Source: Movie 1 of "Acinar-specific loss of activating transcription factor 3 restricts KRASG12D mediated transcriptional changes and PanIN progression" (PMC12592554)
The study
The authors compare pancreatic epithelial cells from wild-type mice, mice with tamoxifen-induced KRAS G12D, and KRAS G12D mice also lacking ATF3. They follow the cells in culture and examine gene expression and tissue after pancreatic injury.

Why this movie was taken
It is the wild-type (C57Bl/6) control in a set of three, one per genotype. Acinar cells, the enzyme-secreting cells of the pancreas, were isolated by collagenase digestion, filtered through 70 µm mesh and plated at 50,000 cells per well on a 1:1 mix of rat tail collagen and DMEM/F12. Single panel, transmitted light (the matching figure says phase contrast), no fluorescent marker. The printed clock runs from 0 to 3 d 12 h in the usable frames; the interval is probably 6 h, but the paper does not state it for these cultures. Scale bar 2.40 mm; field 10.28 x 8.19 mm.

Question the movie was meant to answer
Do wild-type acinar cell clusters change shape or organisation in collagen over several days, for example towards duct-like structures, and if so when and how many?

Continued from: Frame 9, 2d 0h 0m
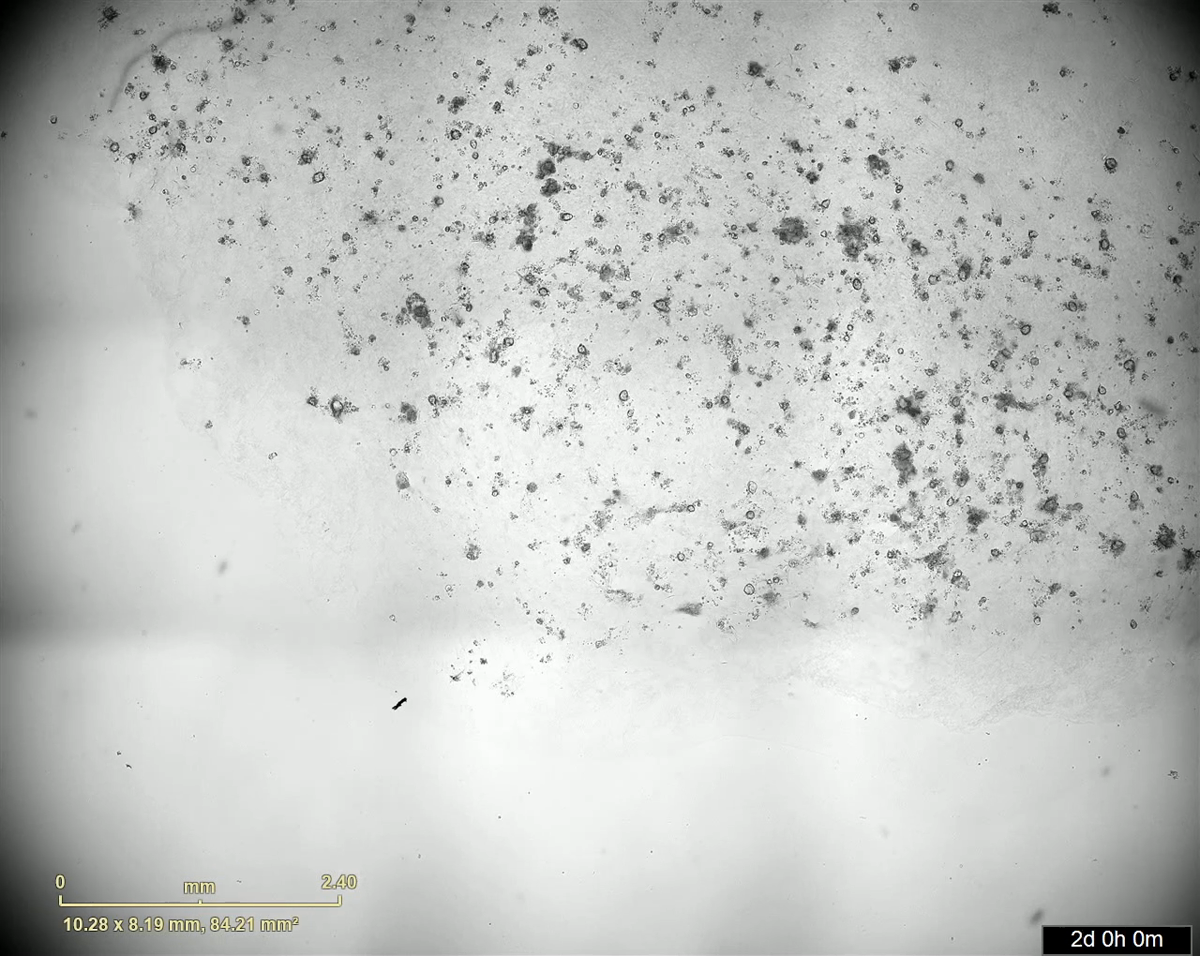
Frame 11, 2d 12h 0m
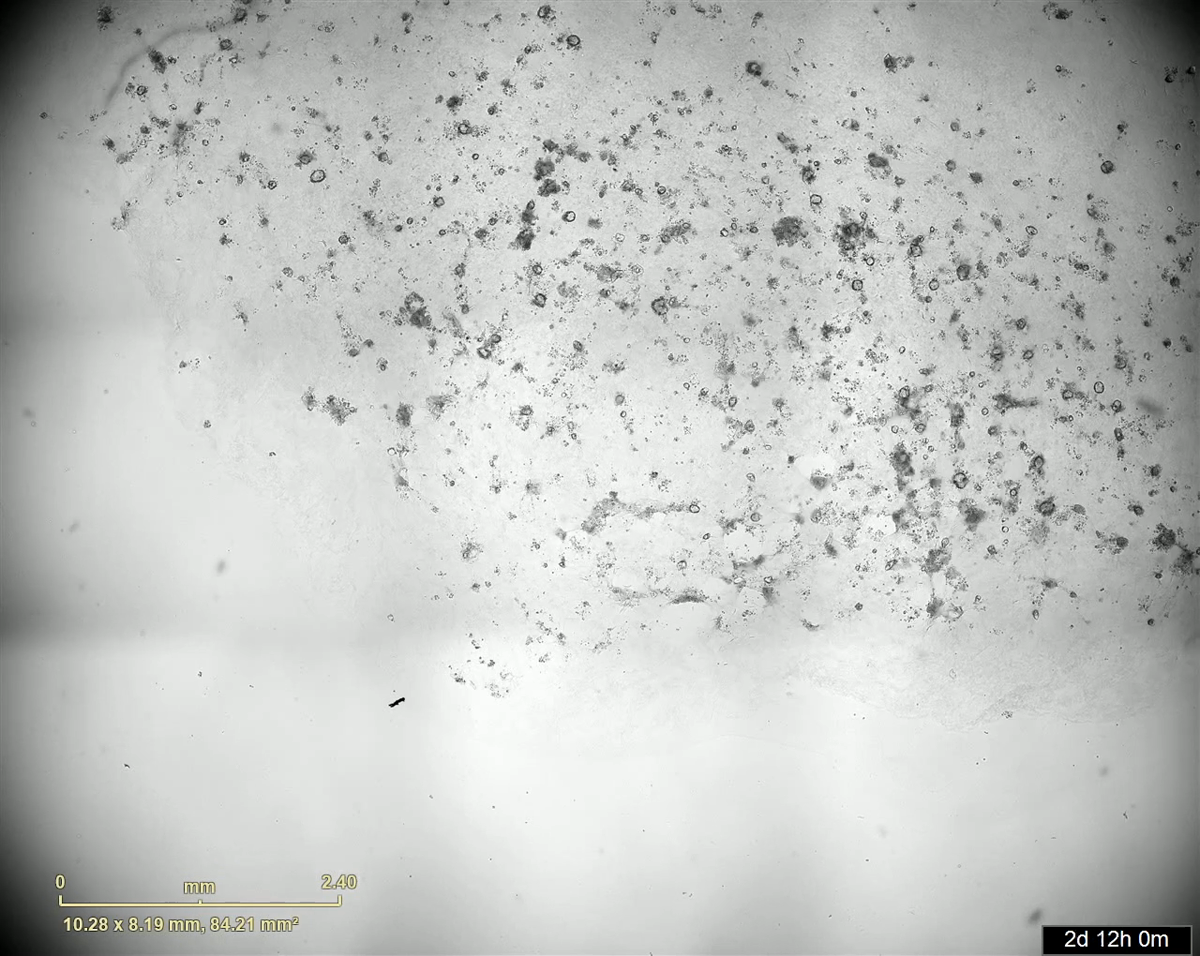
The cells are now remodelling their matrix while some cysts keep swelling. Around the lower-central culture, scattered groups have joined into longer bands, and smooth, cell-free openings have appeared beside them. The clearest, next to a dense cluster, is visible by 54 hours and grows to roughly 300 µm across, with others following. Near the upper-left margin, clusters and single cells have gathered toward one streak with fine fibres running from it, so traction is not confined to the lower region. Cells probably pull the collagen through integrins and actomyosin, and may also cut it with matrix metalloproteases until it parts. In other work cell traction alone remodels collagen gels irreversibly (PMC5635002). Co-isolated fibroblasts or stellate cells could do this, and local gel detachment is another possibility.

Several persistent rings have become wider and sharper, the upper-left cyst growing from about 80 to 105 µm, and the triangular upper-central cyst is now rounder with a dark, lobed wall. This fits continued fluid secretion, perhaps with some division. However, the ragged margin cluster has lost its clear centre and become granular, so a thick wall does not reliably protect a lumen. A clear lower-central ring had also vanished by 54 hours, near the remodelling gel.

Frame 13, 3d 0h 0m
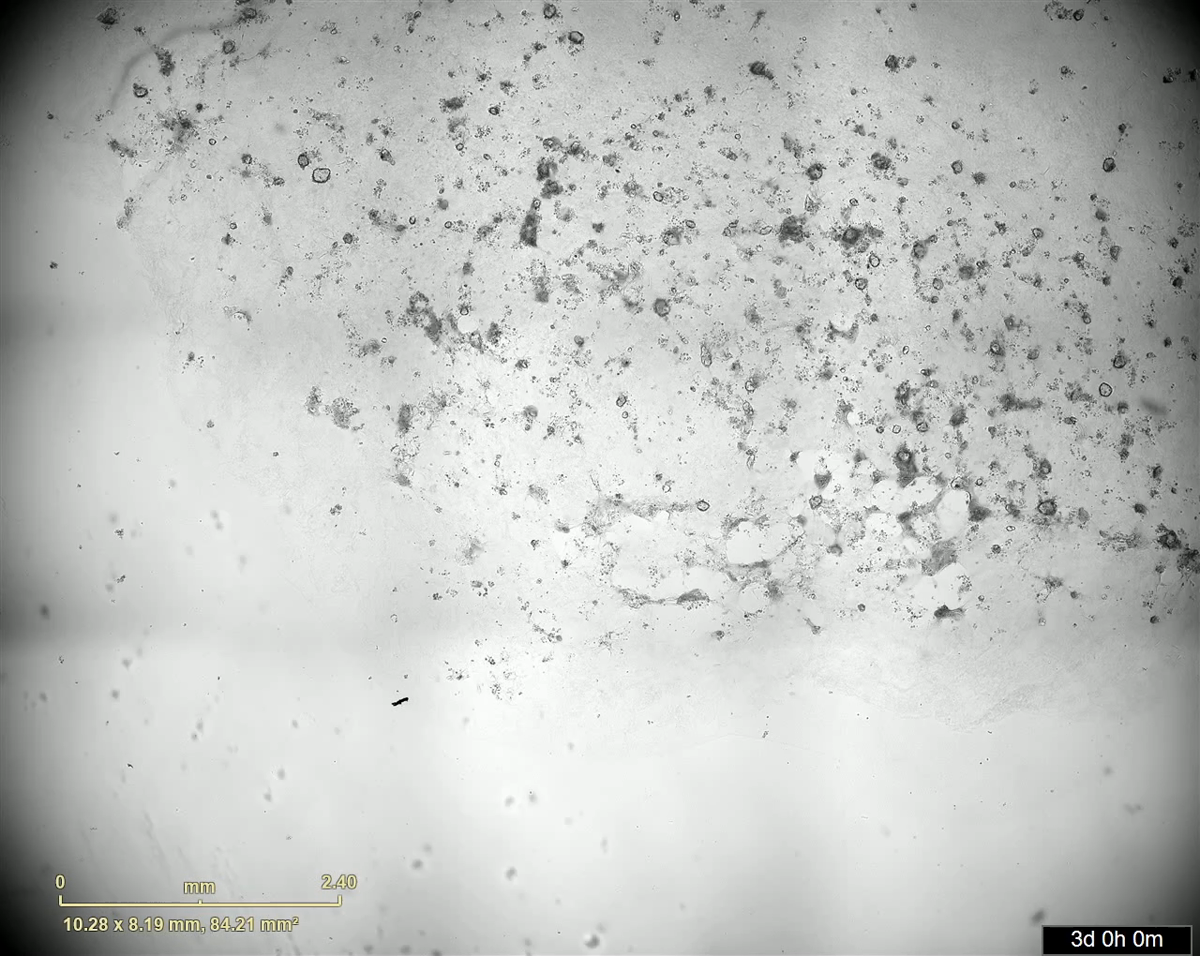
The cells are now opening the matrix into a network, mainly in the lower part of the culture. Openings first enlarge and multiply by 66 hours, then reach roughly 300-500 µm across by 72 hours, with cells gathered into dark knots and grey, flattened bands between them. Actomyosin pulling through integrins probably widens each gap once the collagen gives way, perhaps with protease help; the outer gel margin barely moves, so this is local remodelling. Near the upper-left margin, cells have condensed into a dark focus with radiating fibres and a strand running to a marginal cluster, which looks like collagen drawn taut. The lower gaps are much larger than the cysts and should not be counted as duct-like lumens.

Cyst fates still diverge, but losses now dominate: clear rings are roughly half as many as at 60-66 hours, in a frame that is in good focus. The upper-left cyst (now about 130 µm) and a ring near the right side have widened further, consistent with secretion, and a large dark upper cluster now shows a distinct ring-like centre. The lobed central cyst has rounded up at about its former size, but its interior is evenly grey, so its lumen is probably filling rather than deflating. A clear ring beside a new opening is reduced to a small remnant, so matrix failure may destabilise nearby cysts, although collapse could have come first.

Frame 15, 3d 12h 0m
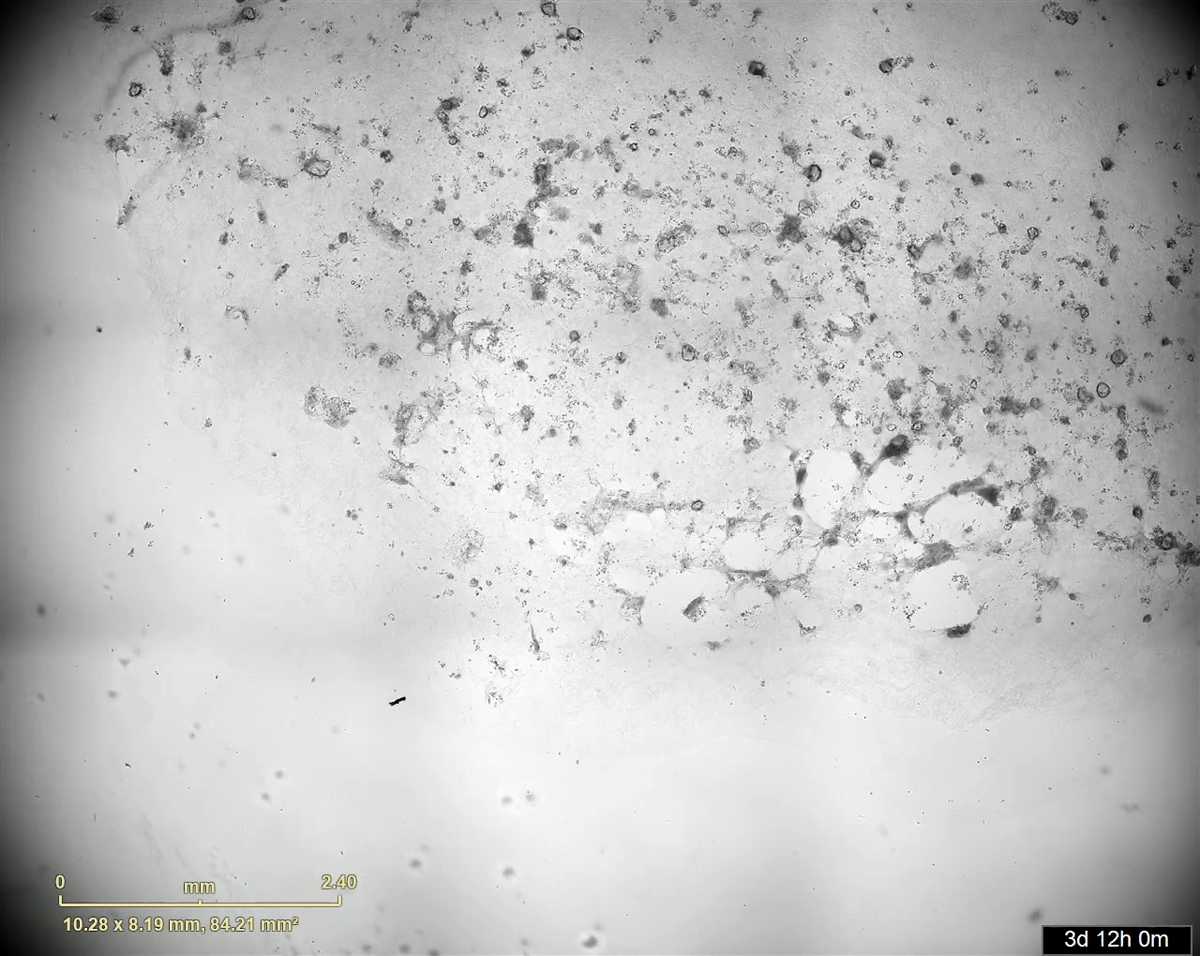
The cells are tearing the collagen into a coarser network as the openings in the lower culture enlarge and merge, several now about 500-700 µm across and the longest merged one about 1 mm. The bands between them have become thicker and darker, with dense knots at the junctions, as expected if actomyosin tension gathers cells and collagen into the remaining struts. By 84 hours one lower strut has given way, leaving a cell clump isolated in the gap. A smaller network is forming around the left-central clusters, and the upper-left focus has grown denser, so remodelling is not confined to the lower region.

The enlarged upper-left cyst has fused with its neighbour. A smaller cyst that formed from the dark cluster beside it moved in to touch it by 78 hours, and by 84 hours the two share one outline about 200 µm long, with a clear main space and a ragged, granular edge where they joined. Two rings among the openings are lost by 78 hours, yet another beside them stays clear, so nearby matrix failure does not always destroy a lumen. The large upper cluster shows at least two ring-like compartments, and the right-side ring persists. Wild-type acini can therefore hollow, but clear rings are now far fewer than the few dozen at 48 hours, partly through fusion and partly through a slightly softer focus; whether their cells became duct-like remains untested here.

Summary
Wild-type acini, cut from their ducts and placed with collagen, first loosen, then some enclose fluid, and finally cells remodel the matrix. At 0 h most are dark, compact clusters, with one or two small rings already present. By 12-18 h many are paler and more granular, probably through looser packing, granule loss or early death. In the central culture clear-centred rings rise from about five at 12 h to a dozen at 18 h. Hollowing reaches larger clusters by 24-36 h, consistent with polarised cells sealing a lumen and pumping in ions, with water following. Neighbouring cysts also approach and fuse, at about 18-24 h, 30-36 h and 78-84 h in three followed cases. Clear rings are most numerous around 48 h and clearly fewer by 72 h; some widen and persist, while others fill, fold into knots or become granular. Clusters begin moving inward at 36-48 h, and from 48-54 h cell-free openings appear in the lower culture. They reach 300-500 µm by 72 h and merge to 500-700 µm or more by 84 h, probably because actomyosin tension tears weakened collagen while the outer margin stays nearly fixed.

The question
The movie answers this partly. Wild-type clusters do change shape, and a minority become duct-like in form: hollow, smooth-rimmed cysts. Solid clusters replaced by rings on the spot were seen by 18, 24 and 42 h. At the peak, around 48 h, I estimate a few dozen clear rings among several hundred clusters and fragments, but focus and low magnification make this uncertain. By 3d 12h most have been lost or fused, so the number ever formed exceeds the number standing. The large openings are matrix gaps, not lumens. Without markers, the movie cannot show whether cells became ductal; in other work, wild-type acini in collagen lost acinar transcripts and gained Krt19 over 4 days (PMC6668398). In the KRAS companion movie rings are plentiful at the first frame and the gel is drawn into a network by 24 h, about a day earlier than here, and the KRAS, ATF3-deficient culture also starts with rings. However, each is one culture, both gels have a large hole at the start, and density differs, so this is no measure of genotype.

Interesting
Matrix opening starts locally and late, beside dense clusters. It could reflect contractile stellate cells or fibroblasts, or epithelial cells that gained traction. I am confident of the openings, but unsure of the cause, since gel detachment could contribute. Vimentin, PDGFR and E-cadherin staining, collagen imaging, and blebbistatin or metalloprotease inhibitors would separate these.

Cysts often lose their clear lumen after swelling or fusing, several without shrinking. Cells or debris may fill the space, or secretion and junction sealing may fail. Pairs may be drawn together by traction through the collagen. I am fairly sure of the turnover and of fusion in the followed pairs, less sure of mechanism. Higher-magnification z-stacks with a death dye, ZO-1 imaging, forskolin or CFTR inhibition, and blebbistatin would test this.

Rings appear over a wide range of times, one or two already at 0 h. Early ones may be sealed duct fragments and later ones converted acini; this is a guess. Tracing acinar cells with a Ptf1a- or Mist1-driven reporter, then staining for amylase, KRT19 and SOX9, would distinguish them.

